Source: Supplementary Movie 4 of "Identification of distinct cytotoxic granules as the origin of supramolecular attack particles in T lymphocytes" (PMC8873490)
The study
Cytotoxic T lymphocytes (CTLs) kill target cells with proteins such as granzyme B (GzmB), which can be released in soluble form or in supramolecular attack particles (SMAPs), which have a core of cytotoxic proteins and a shell containing thrombospondin-1 (TSP-1). The authors study the granules of mouse CTLs and what they release.

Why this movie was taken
To follow both markers live at the cell's contact with a stimulating surface. A wild-type mouse CTL, co-transfected with GzmB-mCherry (red) and TSP-1-GFPspark (green), sits on glass coated with anti-CD3 antibody, which induces synapse formation; calcium-containing buffer is perfused to stimulate secretion. Yellow means both signals overlap. Imaging is by TIRF microscopy, which shows only fluorescence close to the glass. Single merged panel, 147 frames. Recording was at 10 Hz (100 ms exposure) at about 20 °C; no clock is printed, and it is unsure whether every recorded frame is kept in the file. Scale bar 1 µm.

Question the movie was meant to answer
How do the GzmB and TSP-1 signals behave over time at the contact with the stimulating surface?

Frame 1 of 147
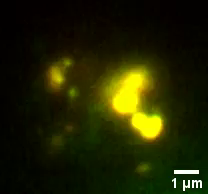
This killer T cell is pressing its membrane against anti-CD3, which engages the T-cell receptor as a target would and draws lytic granules to the contact. In CTLs generally, granules travel along microtubules to the synapse, dock, and fuse when calcium entry drives the SNARE machinery. Fusion can free soluble GzmB, which would disperse within a fraction of a second to seconds, or expel SMAPs, whose TSP-1-containing shell should hold the cargo together as a lasting particle. Following GzmB-mCherry and TSP-1-GFPspark together as calcium is perfused tests whether they share granules, and whether they leave together, disperse or stay on the glass.

At this moment the cell already holds loaded compartments within the roughly 100-200 nm that TIRF reports. Two intense bodies carry both proteins; the longer spans about 2 µm, larger than a typical CTL granule, so each is probably several granules clustered together. Their signal is saturated, so the overlap shows shared location but not the GzmB:TSP-1 ratio, nor that both sit in one granule. Fainter structures also contain both, perhaps with less cargo or lying deeper, while one small punctum is mainly TSP-1, suggesting that the markers are not always packaged equally. A single frame cannot show whether any material has already been released.

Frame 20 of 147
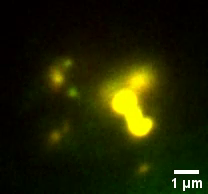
The CTL is rearranging its granules at the contact, and nothing here yet looks like secretion. The long body resolves into separate compartments, supporting the idea that it was a cluster: its upper member fades, becomes hazier and drifts slightly outward, while the middle one stays put. The fading takes many frames, about a second if every frame was kept, and GzmB and TSP-1 decline together. That fits a granule lifting out of the TIRF field. Fusion would more likely give an abrupt loss or a spreading cloud of GzmB, though slow partial release cannot be excluded.

Meanwhile the lower body shifts roughly 0.4 µm toward the middle one until their signals join. Motors or cortical actin probably move it; saturation and the diffraction limit hide whether the membranes fuse or merely touch. A faint GzmB- and TSP-1-containing granule to the side sharpens and brightens, probably approaching the glass. The mainly TSP-1 punctum holds its position, as a docked or tethered compartment, or already released material, would.

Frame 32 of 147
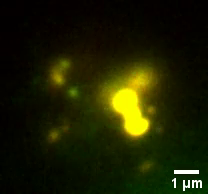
The CTL is still repositioning its granules, and one new small structure has reached the contact. Beside the two joined bodies, a dim punctum appears within about two frames and then stays nearly in place. It first shows mainly TSP-1, then GzmB as well. A small granule entering the TIRF field would do this, and if the channels were captured one after the other, its arrival between exposures could explain the apparent order. A little released material stuck to the glass is also possible, but no neighbouring compartment loses signal abruptly and no GzmB cloud spreads.

The upper granule keeps fading gradually in both markers and grows more diffuse, again favouring withdrawal from the membrane over fusion. The lower body creeps roughly 0.1-0.2 µm further inward, yet a narrow waist persists, so the pair probably remains separate compartments held together. The mainly TSP-1 punctum remains fixed, consistent with firm tethering or deposited material.

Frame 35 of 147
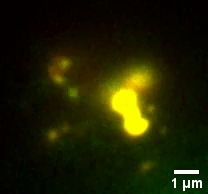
The CTL has now secreted: this is the first convincing granule fusion, in the faint two-marker group away from the joined bodies. TSP-1-GFPspark flares in a single frame, with a bright halo of about 1 µm and a dimmer cloud reaching more than 2 µm over the contact; about 70% of that rise is gone one frame later. Opening the acidic lumen to neutral medium probably unquenches the GFP as cargo escapes. GzmB-mCherry, less pH-sensitive, brightens and spreads a frame later, then largely fades. That lag need not mean TSP-1 leaves first; channels exposed in sequence could produce it.

Withdrawal would not give an outward burst in both markers, so most of this cargo probably dispersed as soluble protein within about 0.2-0.3 s if every frame was kept. Two small puncta containing both proteins and a faint GzmB-rich arc remain. The upper punctum was already there and is probably an unfused neighbour; the lower, at the inner edge of the emptied granule, may be another granule or retained cargo. The large joined bodies and the mainly TSP-1 punctum stay put, so release was local.

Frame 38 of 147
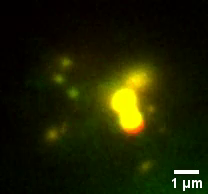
The CTL has probably begun to secrete again, this time from the lower of the two large bodies. In the last frame TSP-1-GFPspark brightens diffusely over the dim membrane around that body, out to at least 2 µm, while GzmB-mCherry rises more weakly. A granule merely moving or withdrawing should not light up membrane that far away. At the same moment the body's far edge moves about 0.3 µm toward its partner. Saturation hides any flare inside the body, and the cloud is fainter than at the first fusion, so the amount released is unclear.

A GzmB-only crescent marks the edge the body has just left. If mCherry is exposed just before GFP, GzmB is recorded at an earlier moment, before the edge moved or emptied; that order would also explain TSP-1 appearing first in the new punctum and at the first fusion. Real loss of TSP-1 from that edge remains possible.

At the first fusion site the last loose GzmB, the faint arc, disappears within one or two frames, as diffusing soluble protein would. The two neighbouring puncta stay, still carrying both markers but now with TSP-1 relatively stronger. They could be retained cargo held with TSP-1 or unfused granules; persistence alone does not decide.

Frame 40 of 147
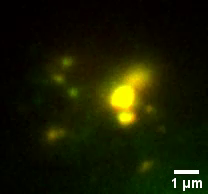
The CTL is emptying the lower of the two large bodies, continuing the probable release. Over two frames (about 0.2 s if every frame was kept) this body loses much of both its GzmB and its TSP-1 signal, and its edge retreats another 0.3 µm or so. The diffuse TSP-1 cloud around it has already gone in the first of these frames, while a trace of extra GzmB lingers over the surrounding membrane for that one frame, the same order as at the first fusion. Abrupt loss together with a short-lived cloud favours fusion over withdrawal, although some of the body may also be moving away from the glass.

A dim gap now separates the shrunken body from its partner, which supports the view that they were distinct compartments held side by side rather than fused into one.

The GzmB crescent did not stay where it was: it thinned and followed the retreating edge, and fainter GzmB-rich rims now border both bodies. That argues against GzmB deposited on the glass and fits mCherry being exposed before GFP. The small puncta at the earlier fusion site and the mainly TSP-1 punctum persist.

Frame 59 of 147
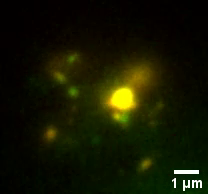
The CTL has emptied most of the lower large body, leaving two unlike remnants beneath its still-saturated partner: one carries both markers, the other mainly TSP-1. The big loss is over within three or four frames of the brief diffuse cloud, as expected for fusion; both remnants then fade slowly in place for about 1.6 s if every frame was kept. In the mainly TSP-1 remnant GzmB falls faster than TSP-1, and a mismatch lasting that long cannot come from sequential exposure. Probably much of the GzmB dispersed while TSP-1-containing cargo lingered, with the GFP made brighter at neutral pH. Still, a TSP-1-rich granule may simply have been hidden by saturation.

The hazy upper granule keeps fading, now losing TSP-1 faster than GzmB. That fits retreat from the glass if the longer-wavelength mCherry excitation reaches deeper, though GFP bleaching could contribute.

At the first fusion site, the upper punctum creeps about 0.3 µm, arguing against cargo firmly stuck to glass, and a faint GzmB-bearing haze begins to form between the two puncta, probably another granule approaching. The mainly TSP-1 punctum stays fixed.

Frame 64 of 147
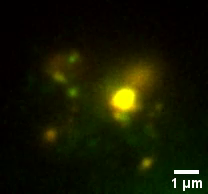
The CTL shows no new fusion in this interval, about half a second if every frame was kept: no TSP-1 flare and no spreading GzmB appear anywhere at the contact. The two remnants beneath the large body keep dimming in place, gradually and in both markers, and the TSP-1-rich one loses some of its contrast. The fixed, mainly TSP-1 punctum nearby holds its brightness, so GFP bleaching alone is unlikely to explain that loss. Slow retreat from the glass or continued leakage of cargo would fit better. Either way, these remnants do not yet behave like stable SMAPs deposited on the glass.

The large body moves by less than 0.1 µm and stays saturated, as a docked or tethered granule cluster would. A separate two-marker granule toward the cell's lower side brightens by about a fifth in GzmB and TSP-1 alike while holding its place, so it is probably settling closer to the membrane, with no sign of release. Calcium is evidently not triggering all the granules at once.

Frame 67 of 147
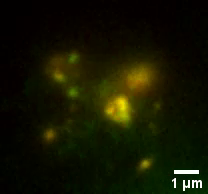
The CTL has probably secreted again, this time from the large granule body at the centre of the contact. TSP-1-GFPspark flares in one frame, mostly over the body's lower side and the two remnants, reaching roughly half a micrometre beyond the GzmB signal, with a dimmer cloud across much of the contact. One frame later the flare has collapsed and GzmB-mCherry fills a broader area with a GzmB-rich rim, its own cloud spreading outward. By the next frame both signals have dropped sharply. The earlier releases followed the same order, so GFP unquenching and sequential exposure are again likely. The body also shifts about 0.3 µm toward the remnants, so movement may explain part of the marker offset, but not the flare, cloud and rapid loss together.

Release looks incomplete: a lumpy residue about 1 µm across, with several brighter spots inside it, keeps both markers. In other CTL work, multicore granules hold several dense SMAPs about 0.14 µm across (PMC11831147), and fusion that leaves particles at the synapse is attributed to them, whereas single-core granules release only soluble cargo (PMC13035909). The residue could therefore be a group of SMAPs from a multicore granule, unfused granules from the cluster, or both; only persistence and mobility can begin to separate these.

The hazy upper granule becomes rounder and slightly brighter in both markers, so its retreat has paused or reversed.

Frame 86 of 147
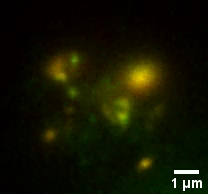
The CTL loses more than half of the central residue while one punctum in it keeps its cargo. GzmB falls by about 60% and TSP-1 by about 50% within seven frames (0.7 s if all were kept), part of it in an abrupt drop over two or three frames, and the inner part empties of about four fifths of each marker. The two proteins therefore leave largely together, and the small excess loss of GzmB could be soluble protein escaping or simply GFP unquenched at neutral pH. No clear cloud marks this second drop, so a small release and the withdrawal of an unfused granule are both possible.

Two nearly stationary puncta stand out afterwards. The upper one goes on fading in both markers; the lower one holds its GzmB and TSP-1 almost constant, as a SMAP that binds its cargo would, though an unfused granule would look similar.

The hazy upper granule stays dim, then brightens sharply in both markers over the last three frames and becomes more sharply peaked. It is probably moving toward the membrane; no spreading cloud yet marks fusion, though an early pore opening cannot be excluded. At the first fusion site, a GzmB-rich compartment brightens gradually, suggesting another granule is approaching.

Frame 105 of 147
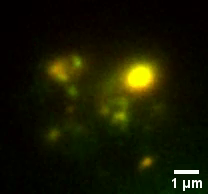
The CTL is bringing its upper granule, or granule cluster, down onto the synaptic membrane, priming a possible next release. Its GzmB and TSP-1 signals climb steadily for about 1.9 s if every frame was kept, until both saturate in a compact, nearly stationary body. TSP-1 catches up with the initially stronger GzmB, reversing the colour change seen during withdrawal, as expected if the GFP evanescent field is shallower. With no flash or spreading cloud, the sharp brightening at the end of the last interval now looks like approach rather than early fusion, although saturation could hide a narrow pore.

At the central fusion site, the residue dims slowly. Its lower punctum keeps both TSP-1 and GzmB and barely moves, fitting retained SMAP-like cargo, though an unfused granule remains possible.

A separate small granule on the side of the first fusion site gradually loses GzmB more than TSP-1 without a burst. Slow leakage or mCherry bleaching could explain this better than simple retreat.

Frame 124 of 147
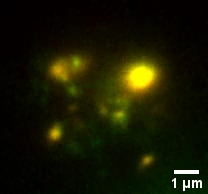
The CTL is bringing another small granule to the synapse, on the side of the first fusion site. This dim compartment brightens more than twofold nearly in place over about 1.3 s if every frame was kept, without a flash or spreading cloud, so approach is likelier than fusion. It appears to be the small side granule I described as losing GzmB; the returning GzmB argues against leakage or bleaching there. TSP-1 rises too, but GzmB gains more by the end, opposite to the upper granule. The GzmB:TSP-1 ratio is therefore not a reliable depth gauge here; a second, GzmB-rich granule may have joined it. At the first fusion site itself, a faint GzmB-rich haze also starts to appear beyond the upper punctum.

The large upper body stays saturated and moves little, as if docked or tethered, with no visible release despite its supply of cargo. At the central fusion site the upper residue thins, while the lower punctum barely moves and keeps both GzmB and TSP-1 at an almost steady level. Its longer survival fits retained SMAP-like cargo, but an unfused granule remains possible.

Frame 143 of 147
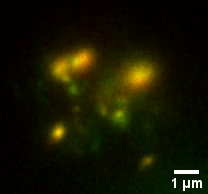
The CTL is pulling its large upper granule body back from the synapse without visibly secreting it. Its signal stays saturated at first, then falls smoothly over about 1.3 s if every frame was kept, becoming hazier while TSP-1 drops more than GzmB. This reverses the change seen during its approach. Fusion should instead give a TSP-1 flare and a spreading cloud, and neither appears, although slow leakage remains possible. "Docked or tethered" was therefore too strong: this body visits the membrane and leaves, perhaps carried by motors or cortical movement.

The whole cell is not lifting, because at the first fusion site a GzmB-rich compartment brightens about fourfold beside the upper TSP-1-rich punctum, which crept earlier but holds its place now; the compartment is probably approaching the glass. The small side granule also brightens slightly and creeps 0.1-0.2 µm inward.

At the central fusion site, the lower punctum keeps its position and nearly all of its GzmB and TSP-1, roughly 7.6 s after release. That strengthens the case for retained SMAP-like cargo, without excluding an unfused granule.

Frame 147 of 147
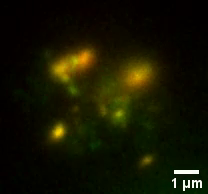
The CTL keeps drawing its large upper granule body away from the synapse, still loaded and with no visible fusion. Its signal dims slightly further in both markers and its outline softens over about 0.4 s if every frame was kept, continuing the earlier withdrawal with neither a TSP-1 flare nor a GzmB cloud. At the first fusion site, the GzmB-rich compartment stops brightening and stays in place. The TSP-1-rich punctum beside it shifts by less than 0.1 µm, too little to show whether the two are separate granules or one unevenly filled one.

At the central fusion site, the lower punctum stays in place with both markers, now about 8 s after release. Soluble cargo there was gone within a second, so part of the GzmB probably remains bound in a SMAP-like particle. An unfused granule would look much the same, and only seeing the punctum left on the glass after the cell moved off would separate the two.

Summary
A CTL engaged through anti-CD3 brings GzmB- and TSP-1-containing granules to the synapse, where fusion releases their cargo. Times assume every frame was kept at 10 Hz; if each frame combines two 100 ms exposures taken in turn, they would double. At the start, most visible granules carry both markers, several clustered into large bodies. For about 3 s the cell mainly repositions them. At about 3.2-3.4 s a small granule fuses: TSP-1-GFPspark flares, GzmB spreads, and most of both is gone within 0.2-0.3 s. At about 3.7-4.0 s the lower large body rapidly loses signal with a faint diffuse cloud, so it probably fuses too, leaving two fading remnants. At about 6.4-6.6 s the central body probably fuses, with the same flare and rapid loss. Within the next 0.7 s its residue loses over half of both markers. One punctum then stays nearly fixed, with GzmB and TSP-1 almost steady, until the end, about 8 s after release. The upper body meanwhile withdraws, returns to the membrane by about 10 s, then retreats again without visible secretion. Other granules gather near the first fusion site.

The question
GzmB and TSP-1 mostly share compartments, which arrive and retreat together (frames 1-32, 86-105, 124-147). In three events a brief cloud of both markers is followed by rapid loss (frames 33-35, 38-41 and 65-67), clear in the first and third and faint in the second, consistent with fusion and release of soluble cargo. At the central site most of both proteins disperses, but a punctum holding both persists (frames 67-147). This suggests that one release can yield both dispersing protein and a lasting SMAP-like particle, as reported for multicore granules, whose fusion leaves particles at the synapse (PMC13035909). GzmB drops only slightly more than TSP-1 there; the strongest separation is in one remnant of the second release. The movie answers the question partly. Co-arrival and rapid loss are clear, but saturation, pH-sensitive GFP and possible unfused granules leave the identity of the residue unproven.

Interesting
1. The upper granule body withdraws, returns and retreats while other granules fuse. Granules may differ in tethering or priming, so calcium alone would not be enough. In human CTLs, too, fusion ends while granules remain at the synapse (PMC4546685). The visits are clear; their cause is a guess. Imaging labelled microtubules, or a priming factor such as Munc13-4, alongside depletion would test this.

2. A mainly TSP-1 punctum beside the first fusion site stays within about 0.15 µm from the first frame to the last, fading by only about a fifth. It could be a TSP-1-rich compartment with little GzmB, or material deposited earlier. Its persistence is certain, its identity is not. A membrane-impermeant quencher or anti-GFP would reveal whether it is outside the cell, and endogenous staining would check for overexpression effects.

3. Two GzmB-rich compartments appear at the first fusion site after release, one building from about frame 55 and the other from about frame 115. The site may be a favoured docking zone, but one cell cannot exclude chance; my confidence is low. Mapping fusions and arrivals across many cells against randomised positions, with labelled actin and centrosome, would test it.

